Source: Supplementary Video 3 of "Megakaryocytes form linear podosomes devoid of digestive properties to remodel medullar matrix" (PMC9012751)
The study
The authors culture mouse bone marrow progenitors with thrombopoietin (mTPO) so that they mature into megakaryocytes, the cells that make platelets. They plate them on fibrillar collagen I and study their podosomes, which are F-actin-based structures connecting the cell to the matrix, at different stages of maturation.

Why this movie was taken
In fixed mature cells on collagen fibres, the authors saw both dot-like podosomes and elongated F-actin structures. Live imaging was used to follow how these behave over time. The cell is a day-3 megakaryocyte (D3MK) transduced with a lentivirus for Lifeact-GFP (green, labels F-actin), cultured on Horm collagen (100 µg/ml; about 5 h according to the related figure). The collagen is not shown in a separate colour. Single-panel confocal view of a very small area, 105 by 84 pixels; one frame every 9.8 s, 218 frames, so about 35 min if every acquired frame is included. No scale bar or clock is evident in the frames supplied.

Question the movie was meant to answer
How do the shape, number and position of the F-actin structures change over time, if at all?

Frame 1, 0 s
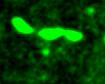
This megakaryocyte is gripping fibrillar collagen I through dense F-actin assemblies on its underside, reported here by Lifeact-GFP. In podosomes generally, the Arp2/3 complex, activated by WASP, builds a branched-actin core, which pushes against the membrane while actomyosin cables link it to a surrounding ring of integrins and adaptors such as vinculin and talin. Constant polymerisation and disassembly typically renew a podosome within minutes, letting the cell probe and sometimes degrade matrix. Megakaryocytes are thought to use them to cross the vessel wall's basement membrane before releasing platelets. The experiment asks whether the elongated structures seen on collagen fibres are stable or remodel, and how they relate to the dots.

At the start, most of the local F-actin is in a broken line: one oblique elongated body, then a longer one with two lobes joined at a narrow waist. The waist suggests two neighbouring podosomes fusing, or one body dividing; a single frame cannot say which, and the saturated signal hides any separate cores. The end-to-end arrangement probably follows a collagen fibre, though collagen is not shown. A few small, dimmer puncta lie apart, possibly nascent or dissolving podosomes, over weak cytoplasmic or cortical signal.

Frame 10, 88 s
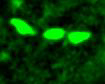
The megakaryocyte has split the two-lobed F-actin body into two, which settles the earlier question for now in favour of division. The waist thins by about 20 s, is nearly severed at 29 s and stays open to 88 s, although weak F-actin may still bridge the gap. The gap opens where the waist was, before the halves shift appreciably, so filaments there were probably lost locally, with cofilin-type severing outpacing Arp2/3 assembly. Actomyosin pulling could contribute. Macrophage podosomes are also known to divide.

All three bodies persist while changing shape. From about 59 s the outer daughter lengthens mainly at its free end, while the oblique body goes from blunt to tapered, suggesting that actin is added and removed unevenly along each assembly. Their line is kept, consistent with a fixed track such as a collagen fibre.

The punctum beside the line fades within about 40 s, and others appear briefly elsewhere. They may be failed podosomes or endocytic actin patches, or may have left the focal plane.

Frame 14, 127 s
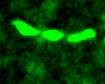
The megakaryocyte is now drawing two separate F-actin bodies together while the recent division holds. The inner end of the oblique body advances toward the middle one, mostly between 98 and 118 s, until only a narrow gap with weak F-actin remains. Its far tip draws in about 70% as far, while the body gains only about 5% in length and almost no area, so it mostly shifts toward its neighbour. Arp2/3-driven assembly at the facing end, with disassembly at the far one, could move it like a treadmill. Actomyosin cables linking the bodies could also pull them together. Fusion has not been shown yet.

The outer daughter changes from a wedge to a longer, club-ended rod, reaching further at its free end mainly by 108 s. It loses width as it lengthens, which suggests its actin is redistributed as well as added to, perhaps along a collagen fibre. The saturated signal hides the total amount.

A punctum away from the line brightens sharply at 98 s and is dim by 108 s. That is brief for a mature podosome, and fits an endocytic or vesicle-associated actin burst or a failed podosome.

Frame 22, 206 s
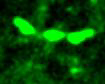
The megakaryocyte is making and losing actin connections along this line within tens of seconds, without holding either a fusion or another division. The oblique body twice sends a thin F-actin bridge to the middle one, at 157 s and more weakly at 176 s. The gap is distinct between them at 167 s and clearly wider by 186–196 s. The approach I described at 127 s was therefore reversible. The oblique body loses its inner end while its far end stays near its original place, which fits local disassembly better than the whole body sliding away. Weak F-actin remains in the gap.

The outer daughter pinches to a narrow neck by 157–167 s, then thickens there again from 176 s and becomes a tapered rod. Probably Arp2/3-driven assembly at the neck caught up with severing, or actin flowed in from the lobes, so a waist does not commit a body to division.

A punctum beside the line at 137 s is gone by 157 s, another short-lived actin burst.

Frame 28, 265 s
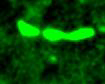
The megakaryocyte has rejoined the two F-actin bodies it separated earlier, so that division was reversible. The narrow gap at 206 s is filled by 216 s while the far ends of both bodies barely move. This suggests actin assembled locally in the gap, perhaps from remnant filaments and shared adhesions, rather than the bodies sliding together. The join lasts through 265 s, but thins to a waist near the old gap, probably where assembly and severing are closely balanced. The outer part loses its side bulge and becomes a smoother rod, consistent with remodelling along a collagen fibre.

The oblique body extends its inner end mostly by 216 s, then slowly loses its far tip and becomes blunter. Unequal assembly and disassembly at its ends could shift it inward without wholesale sliding, although actomyosin pulling remains possible. Its gap to the middle body narrows but stays open.

A bright punctum appears only at 216 s, too brief for a typical mature podosome.

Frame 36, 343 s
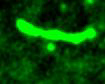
The megakaryocyte has now joined all three F-actin bodies into one continuous, curved band, the first fusion across the inner gap. That gap almost closes at 304 s, reopens by 314 s and fills between 333 and 343 s. The band's far ends stay nearly in place, so local assembly between the bodies again explains the join better than sliding, probably by Arp2/3 branching from filaments left in the gap. Saturation and blur could still hide a fine break.

The earlier join survives: its waist thickens by 294 s, is notched on one side at 314 s and refills by 333 s. Meanwhile the oblique wedge slims into a rod, and the outer part gains a side bulge and a rounded end. The cell probably reshapes actin within a lasting adhesion zone along a collagen fibre.

Off the line, a punctum appears by 294 s, shifts position and dims by 343 s, either one mobile actin structure or successive bursts. Another appears beside the band at 343 s.

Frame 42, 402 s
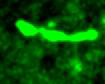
The megakaryocyte breaks and remakes one actin join while weakening the other, so the continuous band was only a passing state. The outer join thins from 353 s, hangs by a thread of F-actin from 363 to 382 s, and is open at 392 s with only weak signal left. It then refills by 402 s. Loss over about 40 s followed by regrowth within one 10 s frame suggests slow net disassembly, then a burst of nucleation, probably WASP–Arp2/3 branching from residual filaments. Saturation may make the refilling look more abrupt than it was.

The inner join stays thick through 392 s and narrows to a thin bridge only at 402 s, just as the outer one recovers. This opposite timing argues for local control of actin turnover rather than one contraction or focus shift along the whole line. The band's far ends barely move, again favouring remodelling within a lasting adhesion zone.

The punctum beside the band is gone by 363 s; another is bright only at 363 s.

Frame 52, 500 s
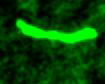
The megakaryocyte has rebuilt a continuous F-actin band, but exchanged material between neighbouring bodies on the way. The outer join that refilled at 402 s lasts a single frame: by 412 s it is wide open, and it stays broken through 431 s. It is narrowly closed at 451 s and thick by 461 s. The inner join breaks at 412 s too, so the opposite timing I stressed at 402 s does not hold consistently; three separate bodies lie in line at that moment.

The inner join recovers steadily and is filled by 451 s, but at 470–480 s a narrow break appears farther along, on the other side of the middle body's inner knob. That knob now belongs to the oblique body, so break sites are not fixed; severing probably acts wherever assembly lags. By 490 s this break has closed too, and at 500 s the former outer gap is among the thickest parts, probably through renewed Arp2/3 assembly. The far ends again hold, fitting a persistent adhesion track.

The middle body puts out a short side bud with a punctum at 470 s, largely lost by 480 s, possibly a failed podosome budding off.

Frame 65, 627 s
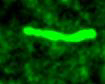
The megakaryocyte has taken the F-actin band through another full cycle of breaking and rejoining, while shortening it at one end. The band is still whole at 539 s but narrowed at two places. The inner one has opened by 568 s, and by 578 s both are open, leaving a short, almost dot-like middle body between two longer ones. Thin stretches thus seem to be where disassembly most easily outruns assembly. The outer join is restored by 588 s, while the oblique body tapers back from the inner gap. That gap fills within the next 10 s, thins again to a narrow bridge at 608 s, and stays slender at 627 s. Recovery at different times again points to local actin turnover, probably renewed Arp2/3 branching in each gap.

The oblique far tip is no longer stable, contrary to the fixed ends I stressed earlier. Most of it goes within 10 s, between 519 and 529 s, leaving a faint remnant in place, which favours disassembly over pulling; it recedes slightly more by 627 s. The outer end barely moves, so the adhesion zone probably persists there while shrinking at the other end.

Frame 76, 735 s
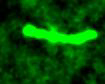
The megakaryocyte now keeps the rejoined F-actin band continuous for over 100 s, although it keeps remodelling within it. A neck forms near the outer end by 647 s, is sharpest at 666 s and has thickened by 686 s; a one-sided notch nearer the middle at 715 s is filled by 735 s. Thin stretches therefore do not always break as they did at 568 s, probably because Arp2/3-driven assembly now catches up with severing sooner, though saturation could hide fine breaks.

The oblique end stops receding and, after thinning at 686 s, swells into a rounded knob by 735 s. The shrinkage I described there at 627 s was thus not sustained. Both ends nearly hold position, consistent with a lasting adhesion zone.

The band's oblique half grows a side bud at 696 s, largely lost by 715 s, and a weaker one a little farther along at 735 s. These could be local branching bursts or podosomes that fail to detach, or passing puncta that touch the band.

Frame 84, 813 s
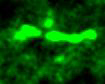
The megakaryocyte has broken the F-actin band again after about 50 more seconds of continuity, and an extra actin lobe now meets the isolated oblique end. The stretch beside that end's knob thins by 784 s, is open at 794 s and is a wide gap by 804 s, while the knob and outer end stay nearly in place. This again suggests that filaments were lost locally, with severing outrunning Arp2/3 assembly, rather than the halves being pulled apart. By 813 s the gap is already narrower, mainly because the middle body has lengthened toward it.

Between 804 and 813 s the oblique body gains an outward lobe at an angle to the band, while its inner tip barely moves, so it has not simply slid. A separate, dimmer punctum lay close to this place at 794 s, so the lobe may be a neighbouring podosome that brightened and touched the body; a branching burst from the body itself is the alternative. Whether the lobe lasts is not yet known.

The bud at 735 s is reduced to a weak punctum by 745 s and lost by 764 s. A bright punctum with a faint tail appears beside the gap at 813 s, possibly a nascent podosome or another brief actin burst.

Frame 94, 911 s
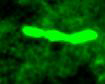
The megakaryocyte has lost the extra F-actin at the oblique end and rebuilt the continuous band. The lobe seen at 813 s stands apart from the oblique body as a separate dot at 823 s and is gone by 833 s, leaving a compact body aligned with the band. It was therefore probably a short-lived neighbouring podosome that touched the body without merging stably, although a piece shed by the body would look similar.

The gap closes haltingly: it is still open at 833 s, narrowly bridged at 843 s, thick at 853 s and thin again at 862 s before filling by 882 s. The oblique body slims while its far tip recedes only slightly, so some actin may be redistributed into the gap alongside new Arp2/3-driven assembly. A shallow waist near the old gap at 911 s marks a likely weak point, while the outer end holds and thickens.

Away from the band, on one flank of its outer half, the diffuse F-actin has begun to disappear since about 800 s, perhaps because a thin sheet of the cell is withdrawing or lifting out of focus there.

The punctum beside the gap is lost by 833 s, and another is bright only at 843 s, again favouring short-lived actin bursts over new, stable podosomes.

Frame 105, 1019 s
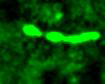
The megakaryocyte has broken the band again at the shallow waist seen at 911 s, supporting the idea that thin stretches are weak points. The break is nearly complete by 931 s, and the gap is widest at 951–960 s. Almost all of the widening comes from the oblique body, which loses its inner taper and becomes nearly dot-like while its far tip barely moves. The middle body's facing end holds still, so severing probably outruns assembly on one side of the gap only, rather than tension pulling both halves apart.

The oblique body regrows a pointed inner tip by 980 s, probably by renewed Arp2/3 branching, but by 1019 s it has not rejoined and only weak F-actin lies in the gap. One assembly can thus pass between dot-like and elongated forms within a minute.

The old outer join stays intact throughout. By 1019 s the outer part is slimmer and reaches slightly farther, consistent with actin redistributing along a fibre. A punctum off the line is bright only at 931 s; another appears at 1019 s.

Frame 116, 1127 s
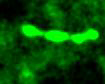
The megakaryocyte has cut the long F-actin body at the outer join and now holds three short bodies in line. By 1039 s a gap separates the middle and outer parts, opening slightly beyond the neck seen at 1019 s. That weakens my suggestion that the thinnest stretch predicts the exact break site. The facing ends and far ends scarcely shift, so local severing again explains the cut better than traction.

The middle body is left with a thin tail, which thickens by 1078 s until the whole body is a spindle, probably through Arp2/3 branching along the surviving filaments. Yet this growth does not restore a thick join: both gaps narrow and widen, and at 1127 s each is crossed only by a thin bridge. Assembly may therefore be favoured within the bodies over the gaps.

On the flank of the outer half, the area without diffuse F-actin has about doubled since 1000 s and its border is moving toward the band, while F-actin on the other flank persists. A local withdrawal of a thin cell sheet fits this better than overall dimming, although the membrane could instead be lifting out of focus.

The outer body's free end slims by 1107 s, then swells into a knob by 1127 s. A punctum bright only at 1107 s lies near the one at 1019 s, possibly a repeated actin burst.

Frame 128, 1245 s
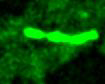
The megakaryocyte has rebuilt the whole band and then briefly released a dot-like F-actin body from its outer end. Both gaps fill by 1147 s, so my suggestion that assembly is favoured within the bodies over the gaps now looks wrong. The inner join opens again by 1176 s, narrows, reopens at 1205 s and is refilled by 1225 s, but is a slender neck again at 1235–1245 s. The outer join never breaks again here, yet it thins at 1176–1196 s and once more at 1235 s, so both remain weak points.

The outer end forms a neck at 1215 s, 10 s after it was thick, and at 1225 s a round body stands free there; it is rejoined by 1235 s. The end hardly moves, so severing probably outran Arp2/3 assembly locally and then fell behind again. A podosome-like dot can thus bud from and merge back into an elongated structure, suggesting the two are interchangeable states of one adhesion zone.

The border where diffuse F-actin ends keeps approaching the outer half of the band, and over half of that flank is now without it. The cell sheet there is probably retracting, while the band beside it stays put.

The oblique tip reaches outward at 1147 s, then recedes. A punctum off the line fades over about a minute, outlasting most earlier bursts.

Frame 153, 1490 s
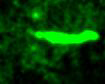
The megakaryocyte has turned the two bodies back into one band and then shortened it by dropping the far part of the oblique body. The inner join opens and closes from frame to frame up to 1323 s, then is a gap from 1333 to 1431 s with only brief, thin bridging, one of the longer separations so far. Meanwhile the oblique body slims, mainly between 1372 and 1431 s, suggesting that disassembly already outpaces Arp2/3 assembly there.

The order is clear: the gap fills first, at 1441–1460 s, and the band is whole at 1470 s. Its oblique tip tapers at 1480 s, and by 1490 s about half of the former oblique body has gone within a single 10 s step. A faint F-actin trace remains where the tip lay, as in the loss near 529 s, which favours disassembly in place over inward pulling. The middle and outer parts stay joined and the outer end holds.

The border of diffuse F-actin has now drawn up close to the outer half of the band. From about 1294 s it leaves a thin F-actin strand running away from the band across the cleared area, probably a retraction fibre, which supports retraction of the cell sheet. The band stays beside this border instead of dissolving with the sheet, as expected if it is held by the matrix.

A punctum is bright off the line at 1490 s, near the lost end, possibly a nascent podosome or another short actin burst.

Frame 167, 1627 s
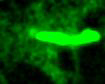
The megakaryocyte now keeps the shortened F-actin band continuous for over two minutes, while a podosome-like knob forms at its oblique end and merges back. That end briefly sends out a thin tip at 1509 s, is blunt by 1539 s, and becomes a knob whose neck is narrowest at 1588–1607 s. The neck refills by 1627 s with the end almost fixed, so local severing probably outran Arp2/3 assembly and then fell behind, this time without a visible break. Saturation could hide a fine one.

The oblique part lost before 1490 s has not regrown, although a weak F-actin spot touches the end at 1588 s and again at 1627 s, near the old tip, perhaps failed attempts to rebuild there. The band therefore stays shorter on this side, while the outer end holds and remains thick.

The faint F-actin strand still crosses the cleared area beside the outer half of the band, with only near-background signal around it. This fits a retraction fibre left by a withdrawing cell sheet, although actin along a crossing collagen fibre would look similar. The punctum at 1490 s is gone by 1539 s, and a brighter one lasts only from 1548 to 1568 s, both again short-lived.

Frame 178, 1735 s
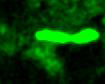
The megakaryocyte keeps the shortened F-actin band whole for another 108 s, but reshapes it from a bent rod into two lobes joined by a waist. A shallow notch on one side sharpens by 1686 s and partly fills by 1695 s. The band then narrows from both sides by 1715 s and still has a clear waist at 1735 s. Its ends hardly move, so local severing is probably outrunning Arp2/3 assembly there rather than the lobes being pulled apart. Earlier waists have either broken or refilled, so this one need not lead to division.

The weak spot touching the oblique end at 1627 s is gone by 1646 s, and that end becomes blunt and rounded without regrowing outward.

The loss of diffuse F-actin has now spread along the same flank to the oblique half, leaving a tapering patch next to the band. The patch brightens at its tip at 1695–1725 s, then dims, while the tip draws somewhat closer to the band. This could be the last part of the cell sheet contracting as it retracts. The strand beyond it is no longer visible by 1715 s, so it has detached, been drawn in or left focus.

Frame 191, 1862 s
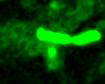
The megakaryocyte keeps its F-actin band in one piece, while the waist refills and thins twice. The waist thickens by 1774 s, is thinnest at 1823 s, is thick again by 1842 s and notched once more at 1862 s. This makes it a recurrent weak point, where Arp2/3-driven assembly probably lags severing and then catches up. The ends hold nearly in place, apart from a small sideways bulge at the oblique end by 1862 s, so stretching is unlikely to be the main cause.

Beside the band, the broad patch of weak F-actin narrows into a strip roughly perpendicular to it by 1803 s, then shortens slightly. This fits the edge of a thin protrusion retracting, perhaps along a crossing collagen fibre. Within the strip, next to the band, F-actin brightens at 1842 s and becomes a compact, intense dot by 1862 s, possibly a nascent podosome, though its persistence is untested. A punctum on the band's other side at 1803 s is gone by 1823 s, another brief burst.

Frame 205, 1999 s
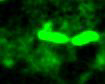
The megakaryocyte has turned the recurrent waist into a near-complete division, so this weak point does sometimes give way. The waist thins to a slender bridge at 1882 s and is open, with only weaker F-actin across it, from 1891 to 1911 s. It is thinly bridged at 1921–1931 s and thick at 1940 s, but is almost severed again at 1960 s and, after narrow bridging, at 1999 s. The facing ends separate only slightly and the far ends stay close to their earlier positions, so local severing alternately outrunning and lagging Arp2/3 assembly still fits better than traction.

At the oblique end, the small bulge seen at 1862 s becomes a broad sideways lobe by 1882 s and shrinks back by 1911 s, probably a branching burst. By 1999 s the bulge has gone, and a dimmer, narrower spur stands slightly farther inward, either a new bud or a passing actin structure touching the body.

The compact dot beside the band draws up to it at 1872 s and is gone by 1882 s; a weaker one is bright at nearly the same place only at 1921 s. These are repeated short bursts rather than a lasting podosome. The strip around them spreads into diffuse F-actin, so the cell sheet that had been retracting here stops and partly spreads again.

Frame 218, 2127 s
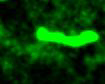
The megakaryocyte closes the recurrent gap twice more and ends with one continuous F-actin band. The join is already broad at 2019 s, 20 s after the near-complete break, but it opens once more at 2068–2078 s before refilling by 2087 s. By 2127 s it is about as thick as its neighbours. The far ends hold throughout, so rapid local nucleation, probably Arp2/3 branching on remnant filaments, explains the refilling better than two bodies sliding together. The same place remains a weak point to the end.

The spur at the oblique end is almost pinched off as a dot at 2009 s, is attached again at 2019 s and has shortened into the body by 2038 s. A weaker bulge follows at 2087 s, a strong one at 2097 s and a rounded knob at 2127 s. This end apparently keeps launching small branching bursts without releasing a lasting podosome. A punctum touching the band near the old gap at 2058 s is gone by 2087 s.

Over the whole movie, F-actin passed repeatedly between short and elongated forms along nearly one line, shortened at the oblique end. This fits a persistent adhesion zone, probably on a collagen fibre, with rapidly renewed actin, though neither adhesion proteins nor collagen is shown.

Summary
The megakaryocyte grips collagen through podosome F-actin, reported by Lifeact-GFP. In podosomes generally, WASP-activated Arp2/3 builds a branched core that severing and depolymerisation continually renew. Here the cell kept remodelling actin along nearly one line for about 35 min. A two-lobed body divided by 29–88 s and rejoined by 216 s, and all three bodies formed one band by 343 s. The band then broke and refilled repeatedly, for example broken at 412–431, 578 and 804 s and whole at 500, 735 and 882 s. It became three short bodies after 1039 s, and a round body separated at its outer end at 1225 s and rejoined by 1235 s. The inner gap closed for good at about 1460 s; the oblique end then lost about half of its former body between 1480 and 1490 s and did not regrow. The outer end, after early extension, largely held. A recurrent waist opened at 1891–1911 and 2068–2078 s and refilled each time. From about 800 s the diffuse F-actin beside the band also withdrew toward it, leaving a thin strand, probably as a cell sheet retracted; it partly spread back after about 1900 s. Local imbalance between assembly and disassembly probably drove the band's cycles within a lasting adhesion zone.

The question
Shape and number change repeatedly and reversibly. Bodies elongate, become nearly dot-like (951–960 s), divide (0–88 s; 1225 s) and fuse (216, 343, 1235 s), so the count varies mostly between one and three. The trend is toward fusion: the actin is almost never one piece before 343 s, but is one piece in every frame from about 1450 to 1880 s, before late, brief breaks. Position changes much less: the bodies stay roughly in line, with early extension at the outer end and later loss at the oblique end (compare 0, 813, 1490 and 2127 s). The movie answers clearly that these structures are dynamic, and that dot-like and elongated forms interconvert here. Reversible dot-to-line transitions, with actin cores fusing along collagen I fibres, are described for mature megakaryocytes in a review [PMC12364889]. The movie answers only partly how: saturation can hide fine breaks, collagen and adhesion proteins are unseen, and this is one small area of one cell.

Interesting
1. Gaps often open and refill while the far ends stay still (392–402 s, 1999–2019 s, 2068–2087 s). Adhesions or remnant filaments may outlast the core and seed new actin. The pattern is fairly certain, the mechanism is not. Image Lifeact with vinculin or talin, unsaturated, then bleach the joins or inhibit Arp2/3 or myosin II.

2. The two ends behave differently: the oblique end shortens in abrupt steps of about 10 s, leaving faint F-actin in place (529, 1490 s), while the outer end persists even as the diffuse F-actin on its flank disappears. Loss of the surrounding sheet therefore does not by itself dissolve the band. Differences in collagen, integrin engagement or tension could explain the asymmetry, which is clear in this cell but of unknown cause. Image the fibre by reflection or second harmonic, with integrin labels and a membrane marker in z-stacks, across many cells.

3. Puncta near the band often last only one to a few frames (216, 813, 1548–1568 s), and some touch or separate from it (823, 2009 s). They may be failed podosomes or endocytic actin, or may leave focus, so confidence is low. Fast volumetric imaging with clathrin and a podosome marker such as cortactin or vinculin would help separate these; Tks5 would be a poor choice, since it falls as megakaryocytes mature [PMC12364889].

